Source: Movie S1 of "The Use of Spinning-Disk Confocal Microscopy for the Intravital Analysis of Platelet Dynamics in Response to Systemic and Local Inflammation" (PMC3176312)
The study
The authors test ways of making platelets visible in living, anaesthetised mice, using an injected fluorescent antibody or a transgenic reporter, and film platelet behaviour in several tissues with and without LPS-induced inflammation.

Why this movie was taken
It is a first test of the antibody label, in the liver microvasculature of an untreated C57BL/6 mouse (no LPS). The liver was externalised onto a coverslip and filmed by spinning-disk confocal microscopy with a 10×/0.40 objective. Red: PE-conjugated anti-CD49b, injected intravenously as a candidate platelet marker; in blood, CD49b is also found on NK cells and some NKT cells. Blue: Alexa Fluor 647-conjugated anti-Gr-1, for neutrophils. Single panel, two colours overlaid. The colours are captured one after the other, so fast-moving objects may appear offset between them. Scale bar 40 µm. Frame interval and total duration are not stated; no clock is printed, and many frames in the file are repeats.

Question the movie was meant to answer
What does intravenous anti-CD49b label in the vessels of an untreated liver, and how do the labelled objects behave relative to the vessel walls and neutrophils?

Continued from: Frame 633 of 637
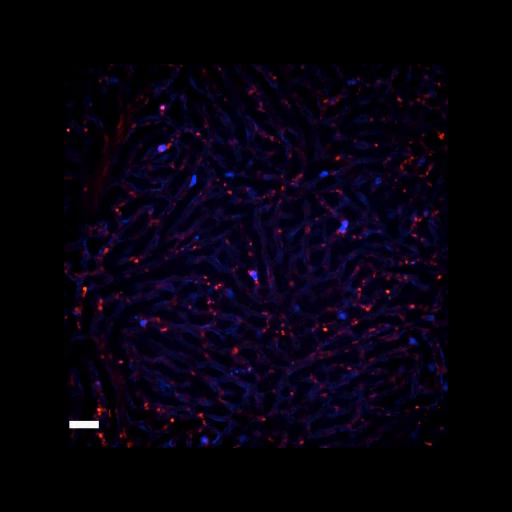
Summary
Sinusoids carry platelets and leukocytes slowly past hepatocytes, and here they held some cells while releasing others. Times are frame numbers because no interval is known.

From frame 1, CD49b marked many small puncta, probably platelets, that passed, paused, crept or stayed. Groups formed and dispersed (rows by frame 165, clusters by frame 291). A left-of-centre cluster lasted until it vanished in one step before frame 513. No growing thrombus appeared. In the central sinusoid a bright punctum crept about 36 µm (frames 9–315), and a round, cell-sized CD49b⁺ object followed the same way by about 42 µm (frames 153–453), ending against an arrested Gr-1⁺ cell by about frame 513.

Several Gr-1⁺ cells, probably neutrophils, held their places throughout. Others were exchanged. One crawled (frame 123), reversed direction (frame 189) and disappeared by frame 231; another crawled at the left from frame 369 and left by 471. New ones settled at the lower edge (by 165), lower right (by 231), centre (by 339) and upper left (by 321 and 513). The double-labelled upper-right cell stretched at frame 513 and was gone by the next distinct time point. Arrivals and losses produced no lasting gathering at one site. CD49b on settled Gr-1⁺ cells repeatedly came and went, suggesting reversible platelet contact.

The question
The movie answers this partly. Anti-CD49b labels many particles inside the sinusoids, mostly small enough to be platelets, without obvious uniform staining of the vessel wall. Their behaviour ranges from passage to lasting retention (frames 27–81, 165, 291–513), but without accumulation. Brief touches fit the touch-and-go contacts known between platelets and Kupffer cells in resting liver [PMC8976409]. Contacts with Gr-1⁺ cells are mostly reversible (frames 123–165, 213, 585, 633), and many Gr-1⁺ cells hold without obvious CD49b.

This movie alone does not show platelet specificity, but the study's platelet-depleted liver (Movie S4) does help: it has few moving puncta, compared with many in another untreated liver (Movie S2), so most mobile particles are very probably platelets. Some stationary puncta survive depletion, so fixed puncta here could include antibody held by Kupffer cells. A cell-sized CD49b⁺ cell, identified by the authors as an NK cell, also remains there. The larger CD49b⁺ objects here (frames 51, 69, 213, 291, 585–609) and the slowly creeping round one may therefore be NK-type cells, though aggregates and motion blur remain possible for the brief ones. A second platelet marker in the same field and known timing are missing.

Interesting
First, neutrophil arrest seems independent of continued platelet contact: the central and lower-edge cells lost roughly half or more of their initial CD49b by frame 585 without moving. Platelets may sample arrested neutrophils. I am moderately confident of the reversibility, less so of platelet identity on each cell, because focus also changes the signal and the round CD49b⁺ object adds to it at the central cell. Filming a platelet reporter with z-stacks, then depleting platelets, would test this.

Second, one CD49b⁺ object of lymphocyte size crept along one sinusoid for about half of the film. NKT cells are known to crawl in sinusoids without a preferred direction, whereas conventional DX5⁺ NK cells are described as passing through [PMC7527534]; this one kept a single direction, so slow crawling is likely but its type is a guess. A smaller bright punctum ahead of it moved at a similar pace, so slow creep alone does not identify a platelet. Co-labelling NK1.1, or a CXCR6 reporter for NKT cells, would decide.

Third, the Gr-1 channel faintly outlines the sinusoids, here and in the study's other untreated and platelet-depleted livers, so platelets do not cause it. Some Gr-1 antibodies also bind Ly6C, which some endothelium expresses, but free antibody, uptake by sinusoidal cells or autofluorescence are equally possible. I am unsure. Isotype and unlabelled controls, and a Ly6G-specific antibody, would separate these.

